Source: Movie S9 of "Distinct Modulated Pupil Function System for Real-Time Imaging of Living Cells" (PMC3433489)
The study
The authors build a microscope add-on (DiMPS) that masks the light in the detection path with computer-controlled liquid crystal mirrors, and test it on beads, fixed cells and living cells. In one mode, siDiMPS, two differently masked images are taken together and one is subtracted from the other, with the aim of sharpening the image.

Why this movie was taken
It tests siDiMPS at a very high camera speed. E-cadherin, a cell adhesion molecule, on the cell surface was labelled with an antibody and then quantum dots (bright fluorescent particles, emission peak 605 nm). The cell line is not stated for this experiment; mouse L fibroblasts expressing E-cadherin are likely. Single panel, siDiMPS only; Movie S8 is the conventional microscope counterpart. The yellow is a display colour. Filmed at 25°C, exposure 1.942 ms, 500 frames per second (2 ms per frame). Pixel size 65.2 nm, so the field is about 7 by 3.5 µm if the file is at camera pixel size. No clock or scale bar is visible.

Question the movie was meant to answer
Can individual labelled E-cadherin spots be told apart at this speed, and how do they behave over time?

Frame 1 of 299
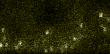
E-cadherin is a single-pass membrane protein whose outer domains bind E-cadherin on neighbouring cells, while its tail binds catenins that can link it to actin. In other cells, unattached molecules diffuse within the membrane, whereas clustering, actin tethering and the cortical actin meshwork slow or confine them. Here antibodies carry quantum dots to the surface pool, so each spot reports a labelled molecule or small group, and E-cadherin without a dot stays unseen. The 299 frames cover only about 0.6 s, too short for a junction to be remodelled but long enough to follow local membrane diffusion and the dots' own blinking.

At this first instant, labelled E-cadherin is sparse and unevenly spread: roughly a dozen spots stand apart, mostly in a broad band along one side of the field, with a large area nearly empty of label. That band may be membrane in focus or near a cell edge; no cell outline is visible to decide. Some spots are compact, as expected for single dots or tight clusters, while others are elongated or paired, suggesting close neighbours, though noise in a 2 ms exposure could distort them. The faint haze between them is probably out-of-focus label. Mobility cannot be judged yet.

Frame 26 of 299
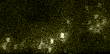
Labelled E-cadherin mostly keeps its arrangement over these 50 ms, while the spots blink and the whole population is carried sideways together. Until about frame 18 the spots share a slight jitter. Then those along the band all shift the same way, by roughly 0.5 µm in 8 ms and about half that again over the next 8 ms, bringing labelled molecules in past one edge. Independent membrane diffusion would scatter the spots, and cell migration is far slower, so this is probably a jolt to the sample or stage.

Individual dots change separately. One isolated spot disappears by frame 13, another is lost there but visible again at frame 18, and the bright outlying spot fades as a band spot brightens. Blinking is the likeliest cause, with focus changes contributing, rather than E-cadherin leaving or clustering. Before the shift, that outlying spot also wandered perhaps 0.1–0.2 µm relative to the others, possible diffusion of a less restrained molecule, though noise limits this reading.

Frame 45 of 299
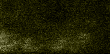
Labelled E-cadherin is still carried as one population, which then reverses direction and drops out of focus. Up to frame 39 the band spots and the isolated spot beside them move about 0.6 µm in 26 ms, keeping their spacing, in uneven steps: quick, then slow, then quick. Label enters past one edge as it leaves by the other. This fits the sample-motion reading, not membrane flow.

On that moving pattern, dots brighten and fade independently. A spot beneath the brightest pair seems to jump 0.3 µm relative to it in 6 ms, but membrane-bound E-cadherin would rarely diffuse that fast, so alternating dots blinking nearby are likelier.

From about frame 41 the whole population is swept back the opposite way, roughly 1.5 µm by frame 45, at about 200 µm/s. All the spots smear together as it goes, leaving diffuse patches that are mostly the old groups displaced, with others entering behind them. Blinking is not synchronised between dots, and internalisation takes far longer, so the membrane has probably moved out of focus, with motion blur adding to it. Single molecules cannot be followed here.

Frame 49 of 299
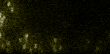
Labelled E-cadherin returns to focus while still being swept along as one population, which supports the earlier view that the membrane left the focal plane and the molecules did not leave the surface. The large diffuse patch near one edge tightens within a few milliseconds and, by frame 49, has resolved into several separate spots. E-cadherin could not decluster and spread that fast, so those neighbours were probably distinct all along.

Meanwhile this patch and the one beside it travel roughly 1.5 µm or more together in 8 ms, slowing over the last frame, as new labelled groups enter behind them. Free diffusion that far would need a coefficient of tens of µm²/s, far above those measured for membrane proteins in other cells, so sample motion remains the best explanation. The patches farther ahead fade almost completely rather than sharpening. Perhaps they lie on membrane at another depth, though blinking could contribute.

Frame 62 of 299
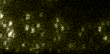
Labelled E-cadherin first pauses and is then carried together again. Until about frame 55 most spots hold their places to within about 0.1 µm, so this membrane population shows no free, rapid diffusion over roughly 12 ms. Two neighbours about 0.4 µm apart trade brightness, one fading as the other brightens at its own site. This is probably independent blinking, and it supports the earlier reading of the apparent jump.

A faint diffuse patch does move against this still background, about 0.8 µm and then 0.6 µm in successive 4 ms steps. That is too fast for membrane-bound E-cadherin, so it may be an unbound dot diffusing in the medium, though random flicker is possible.

From about frame 58 the whole population shifts about 1 µm toward the sparsely labelled side, smearing along its path, then resolves into many separate spots by frame 62 as more labelled E-cadherin enters behind. Renewed sample motion, probably with a focus change, explains this better than clusters breaking apart.

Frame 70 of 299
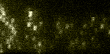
Labelled E-cadherin has come to near-rest, so over these 16 ms most spots keep their spacing and share only a slow drift of about 0.2 µm, probably the tail of the sample motion. Against that stable pattern, individual dots change independently.

The crowded group near one edge loses roughly a third of its light by frame 65, while label right at the edge stays bright. It recovers by frames 66–67, and by frame 70 forms a diagonal line. Most points on that line match sites already labelled at frame 62, so blinking has probably evened out their brightness. The line may mark a membrane ridge or cell border, but E-cadherin has not visibly assembled there. Likewise, an isolated pair about doubles in brightness by frame 69, too fast for recruitment, while the middle group fades.

One spot on the opposite side moves steadily, about 0.25 µm relative to its neighbour. As one diffusive path this would imply roughly 1 µm²/s, fast for E-cadherin in other cells, so local membrane movement or overlapping dots could contribute.

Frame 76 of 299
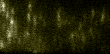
Labelled E-cadherin holds its places until about frame 74, with most spots steady to within roughly 0.1 µm over 8 ms, so this population again shows no rapid free diffusion. The dots still change independently: the brightest isolated spot fades while its close neighbours stay lit, and the diagonal line breaks into separate points along much the same path as one segment brightens. Blinking of dots at fixed sites explains this better than E-cadherin leaving or clustering, and the line's short life weakens the earlier suggestion of a ridge or cell border.

At frame 75 the spots begin to blur, and by frame 76 nearly all are drawn into parallel streaks, displaced about 0.4 µm, most of it within one 2 ms step. This shift runs the same way as the last jolt, at frames 58–62, and across the sideways travel before it. Such shared speed, about 165 µm/s, excludes cell migration and independent diffusion. Another jolt to the sample or stage is likeliest, with the added haze suggesting some loss of focus.

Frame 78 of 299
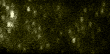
Labelled E-cadherin is still carried together in the direction of the last jolt, but this population is slowing and coming back into focus. Widely separated spots all shift roughly 0.45 µm in 4 ms and largely keep their spacing. Their shared speed falls from about 140 to 85 µm/s, after a peak near 165, so the cells or stage are probably settling. By frame 78 the streaks have shortened into compact spots, and separate labelled groups have come into view behind them.

In the crowded region, a diffuse patch sharpens into two neighbouring points about 0.2 µm apart. These were probably distinct dots all along, blurred by motion and defocus, since E-cadherin would hardly decluster in 2–4 ms.

Brightness does not recover uniformly: the isolated middle streak nearly vanishes, while a spot in the sparser region emerges strongly from a faint smear. Blinking is likely, although uneven refocusing of a tilted or curved membrane could contribute. Neither change shows E-cadherin being recruited or lost.

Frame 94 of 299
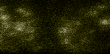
Labelled E-cadherin settles after the last jolt, giving the longest quiet spell since the opening frames, until another disturbance arrives. From frame 78 to 91 (26 ms), three isolated spots keep their places to within roughly 0.1 µm, which limits their free diffusion to about 0.1 µm²/s or less. Slow membrane diffusion and tethering to actin or neighbours would both fit, and this window is too short to separate them.

At steady sites, dots change independently. A middle group brightens from almost nothing, showing two points about 0.2 µm apart at frame 83 that then merge into one strong patch, while the crowded group reshuffles its bright points and the bright spot in the sparser region fades. Overlapping blinkers explain this better than cluster assembly, although slight local movement is possible.

By frame 94 every spot has spread into a diffuse patch, and groups across the field have shifted together by about 0.5 µm, keeping their spacing. This is probably sample motion with loss of focus, not E-cadherin dispersal.

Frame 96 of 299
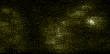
Labelled E-cadherin is still being carried as one population. Separated groups across the field all travel about 0.85 µm in 4 ms, in two nearly equal steps, toward the side holding the crowded group, where some label leaves view. Their spacing changes little, so this continued sample motion reveals nothing about E-cadherin's own mobility.

The new feature is uneven focus. Much of the sudden dimming across the field is display scaling, since the background falls with it. Allowing for that, the crowded group mainly leaves view and the patches behind it dim only slightly, so no abrupt loss of E-cadherin is shown. The middle group stays spread, while the brightest spot on the far side tightens into a compact core with a halo and gains against the background. The labelled membrane probably lies at different depths, on a tilted or curved surface, and crosses the focal plane unevenly. The lone brightening could still be blinking, and neither change indicates E-cadherin dispersing or clustering.

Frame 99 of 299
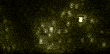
Labelled E-cadherin comes to rest and back into focus. Separated groups all slow in step, moving roughly 0.35, then 0.2, then under 0.1 µm in successive 2 ms frames while largely keeping their spacing. This looks like the sample settling, not E-cadherin meeting a barrier or binding actin.

As the motion ends, the middle haze resolves into about ten points, and the patches beyond it split into neighbours about 0.3–0.4 µm apart. Faint spots also emerge in the sparser region. Declustering across such distances in 4 ms is implausible, so these molecules or small groups were probably separate throughout.

The brightest spot sharpens along with the others, which favours refocusing over the lone blink considered earlier. It may hold several dots, but brightness cannot count molecules, and the faint ring around it is probably optical. Label near the opposite edge recovers only weakly, consistent with exit from view, a different membrane depth, or both.

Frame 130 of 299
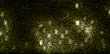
Labelled E-cadherin now sits in its longest quiet spell, about 60 ms, and individual spots begin to differ in mobility. A compact spot beside the middle group and a lone far-side spot stay within roughly 0.1 µm. Against them, the brightest spot creeps about 0.25 µm toward the middle group, while a middle-group spot shifts a similar distance from frame 109 to 130, in a different direction. Shared sample motion cannot explain this. These are probably less restrained molecules or small groups diffusing in the membrane, at a few tenths of a µm²/s, though single paths, local membrane movement or overlapping blinkers make that uncertain.

Other apparent movement is blinking: one spot seems to jump 0.3 µm between frames 115 and 120, but onto a site already labelled at frame 99. The strengthening patch beside the brightest spot likewise largely reuses earlier sites. Label reappears at the opposite edge without a shared shift, so depth or blinking explains its earlier loss better than exit alone.

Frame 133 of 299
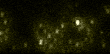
Labelled E-cadherin stays in place over these 6 ms while its dots switch on and off, so what changes is which molecules can be seen. The brightest spot and three spots of the middle group hold position to within about 0.1 µm, extending the quiet spell without a new jolt.

Two neighbours in the middle group fade by frame 132 as another spot lights up about 0.5 µm away. This could pass for a jump, but the new spot is already faintly present at frame 131 while one neighbour is still lit, so they are separate labels. The isolated spot in the sparser region almost vanishes between frames 131 and 132. Independent blinking explains these changes, since internalisation is far slower.

The patch beside the brightest spot loses about a quarter of its light within one 2 ms step, while the middle group barely changes relative to background, so this too is a local change that blinking can explain. By frame 133 most spots and the haze look dimmer together, but the background dims in proportion, so that is display scaling and reports nothing about E-cadherin.

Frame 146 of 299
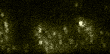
Labelled E-cadherin now shows clear differences in mobility, with no shared sample motion to confuse the reading. Over 26 ms the compact spot beside the middle group stays within about 0.1 µm, and the spot just beyond the brightest one also holds its place until it disappears by frame 146. Meanwhile, a middle-group spot creeps about 0.2 µm one way, while the brightest spot moves a similar distance the other way, largely reversing its earlier drift. Such wandering fits slow membrane diffusion, perhaps within a confined patch, while the stationary molecules may be tethered. However, the brightest spot changes shape and grows a side lobe, so blinking among overlapping dots could shift its apparent centre.

Another middle-group spot vanishes by frame 139, and an elongated one lights up about 0.3 µm away by frame 142; after that gap, they cannot be assumed to be the same molecule. By frame 144 several groups and the haze look brighter together, but the background brightens with them, so this is display scaling and not refocusing or E-cadherin recruitment.

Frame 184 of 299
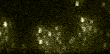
Labelled E-cadherin now separates more clearly into stationary and wandering molecules or small groups, with no shared jolt in 76 ms. The compact spot below the middle group stays within about 0.1 µm, as it appears to have done since frame 99. Over some 170 ms that leaves little free diffusion, roughly 0.02 µm²/s at most, so tethering or tight confinement is more likely here. A dot stuck to the glass could look the same.

Against it, the brightest spot moves about 0.2 µm by frame 152, then lingers, before shifting sideways by a similar distance between frames 171 and 178. A spot near the far corner also wanders about 0.3 µm. Both fit slow membrane diffusion, though blinking neighbours may add to it. The side lobe seen earlier is probably a separate label, resolved about 0.3 µm away.

The upper middle-group spot nearly disappears by frame 165 and returns at its old site by frame 178. That supports blinking of retained E-cadherin over loss and replacement.

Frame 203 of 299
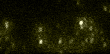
Labelled E-cadherin keeps largely the same sites over these 38 ms, with no shared jolt, while blinking changes which molecules can be seen. The compact spot below the middle group fades almost completely by frame 187, then returns at the same site by frame 190. That supports a retained, tightly confined label, probably a few dots or only one, though sticking to the glass remains possible.

The brightest spot's centre moves about 0.2 µm, but not as one clean path. It lengthens by frame 187, divides into two dimmer points by frame 190, then merges and tightens at a lower site. Overlapping dots changing brightness explain this at least as well as diffusion, so some of its earlier "wandering" may be less certain. The far-corner spot drifts some 0.3 µm, but two points lie there at frame 190, leaving the same ambiguity.

A neighbour in the far group brightens and fades without leaving its site. The middle haze weakens too, perhaps through slight defocus or many dots going dark, so E-cadherin loss cannot be inferred.

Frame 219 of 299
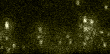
Labelled E-cadherin stays on the surface with no shared jolt for 32 ms, while the far group shows one of the clearer wandering spots so far. Its brightest spot barely moves until frame 208, then shifts about 0.25 µm by frame 219. A neighbour on the group's far side brightens by frame 208 but holds its site within about 0.1 µm, so sample motion cannot explain the shift. Diffusion at some 0.6 µm²/s would fit a less restrained molecule or small group. Because the spot widens at frames 214–216 and then narrows, overlapping blinkers could account for part of the movement.

At frame 214 this group resolves into a ring of about five points, roughly 0.7 µm across, but most were already lit at frames 206–211. The ring, which blurs by frame 219, is therefore probably separate labels briefly visible together, not E-cadherin assembling.

The middle group, by contrast, loses roughly a third of its light relative to background, leaving mainly the compact spot and a few others in a column above it. The loss is specific to this group, so field-wide defocus is unlikely; many dots going dark, a local change in membrane depth, or departure would all fit. The compact spot dims in place, again consistent with tight confinement and dot flicker.

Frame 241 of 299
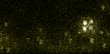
Labelled E-cadherin in the densest group now shows as four neighbours in a rough square, about 0.3–0.4 µm apart, although it has probably not assembled there. Three corners recur at nearly the same sites while blinking separately. The upper spot nearer the field edge vanishes by frame 226 while its neighbour stays bright, then recovers by frame 234. This independence argues against the square being merely optical side lobes of one dot. The spacing may be chance, or may reflect membrane organisation that this movie cannot reveal. The fourth shifts about 0.15 µm between frames 237 and 241, through slow diffusion or overlapping blinkers.

The far-corner spot appears to move 0.2 µm by frame 223, then stays within about 0.15 µm for 36 ms. Temporary confinement could do this, but so could switching between neighbouring dots.

At the opposite edge, a bright spot dims, recovers and fades again at one site, supporting retained label. A lone spot at the field's margin beyond the densest group goes dark by frame 226 and stays dark, and the compact spot below the middle group is dark for about 12 ms before returning. The middle group stays dim while the densest group keeps its brightness, so long dark states or a local depth change are likelier than defocus of the whole field.

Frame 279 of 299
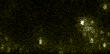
Labelled E-cadherin in the densest group loses its square pattern within 12 ms, again without a shared jolt. One lower corner drops into haze by frame 247, while a crooked strand briefly links the group to the compact spot beneath it, then breaks up by frame 266. Overlapping blinkers probably drew both shapes, which weakens the idea that the square reflected lasting membrane organisation.

The brightest corner stays nearly still until frame 254, then moves outward about 0.25 µm between frames 260 and 279, widening the gap to its neighbour from roughly 0.3 to 0.6 µm. It remains compact, so diffusion at some 0.4 µm²/s is plausible, though a switch between close dots cannot be excluded. The compact spot beneath stays within about 0.05–0.1 µm, so probably tethered or tightly confined label sits beside mobile label.

The far-corner spot wanders about 0.25 µm and comes partly back, as slow or confined diffusion could produce. The bright spot at the opposite edge, which had blinked at one site, goes dark by frame 266 and has not returned by frame 279. A long dark state, loss of the dot's emission or departure would look alike. Elsewhere, single spots fade or relight at unchanged sites, consistent with blinking.

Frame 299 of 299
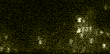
Labelled E-cadherin ends the movie as a mix of mobile and nearly stationary molecules or small groups, again without a shared jolt. The brightest spot in the densest group continues outward about 0.23 µm by frame 292, then stays within roughly 0.05 µm to frame 299. Slow diffusion followed by a pause would fit, but the spot lengthens at frame 282, so overlapping dots may contribute. The compact spot beneath holds its place throughout, consistent with tethering or tight confinement.

Other changes are mostly blinking at retained sites. The isolated middle spot nearly vanishes at frames 282 and 296, returning each time to the same place. The bright point below the moving spot marks a site lit at frames 282–292 and dark at 296. The bar-like shapes among these neighbours are therefore probably crowded blinkers and noise, not E-cadherin assembling.

Isolated labels can thus be told apart at 2 ms, but in crowded areas blinking and overlap can still pass for movement.

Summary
E-cadherin sits in the surface membrane, binding neighbouring cells outside and, through catenins, actin inside. Elsewhere, actin can corral or tether cadherin (PMC9299298), and junctional E-cadherin has mobile and immobile fractions (PMC4728362). Antibody-linked quantum dots reveal only part of the pool here. From about 34 to 196 ms (frames 18–99), labelled E-cadherin was repeatedly carried as one population, at up to about 240 µm/s, and lost and regained focus. It went one way, was swept back about 2.8 µm (frames 41–49), crossed that direction twice (58–62, 75–79), then moved the first way again (92–99). This is probably sample or stage motion, with quieter pauses at 96–108 and 154–180 ms; the conventional counterpart also shifts and refocuses early on. From about 196 to 596 ms (frames 99–299), no shared jolt occurred. At least three spots then kept their sites, while a few wandered, at roughly 0.3 µm²/s for the two best followed. Dots brightened and faded throughout, often at unchanged sites, as blinking would produce. No E-cadherin assembly or internalisation could be established, and 0.6 s is too short to expect junction remodelling.

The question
Partly answered. Isolated E-cadherin spots can be told apart in 2 ms exposures when the sample is still and in focus, as frames 70, 99, 184 and 299 show. Their behaviour is mixed: some hold their sites, a few probably diffuse, and many blink. During fast shared motion and defocus (frames 42–45, 76, 94–96), individual behaviour cannot be read. In dense groups (frames 187–190, 247–266), overlapping blinkers can imitate movement, splitting or clustering. A spot may also hold several molecules. Display brightness appears rescaled from frame to frame, so field-wide brightening or dimming (frames 95, 130–133, 144) is not biology. The conventional counterpart shows a different view, so it gives only a rough comparison: stationary spots measure about 0.16 by 0.25 µm here against roughly 0.22 by 0.24 µm there, sharper along one axis only. All rates assume 2 ms between frames; the stated playback speed, 1.5 times real time, does not obviously fit that.

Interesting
1. The compact spot below the middle group stays within about 0.05 µm from frame 99 to 299, some 400 ms, despite dark spells, while the brightest spot wanders over about 0.5 µm. Actin tethering or tight confinement is plausible. I am confident of the persistent site, not its cause, since a dot stuck to glass could match it. Compare tail-deleted E-cadherin, actin disruption and cells lacking E-cadherin.

2. The far-corner spot's spread rises for about 20 ms, then stays near 0.03 µm² up to 100 ms, as confinement within about 0.2 µm would produce. It lies near its frame 146 site at frame 299. Confidence is moderate to low, because this is one spot and neighbouring blinkers could swap. Use sparser labelling with non-blinking dyes and longer tracks.

3. The middle group shows about ten spots at frame 184 but only one or two clear ones at frame 299. Its light falls by more than half relative to background, mostly by frame 220, while the densest group keeps its own. I am confident the loss is local, so field-wide defocus is unlikely. Long dark states, a local depth change or departure remain. Two-colour labelling with focus tracking, plus a surface-accessible quencher or acid strip to reveal internalised label, could separate them.

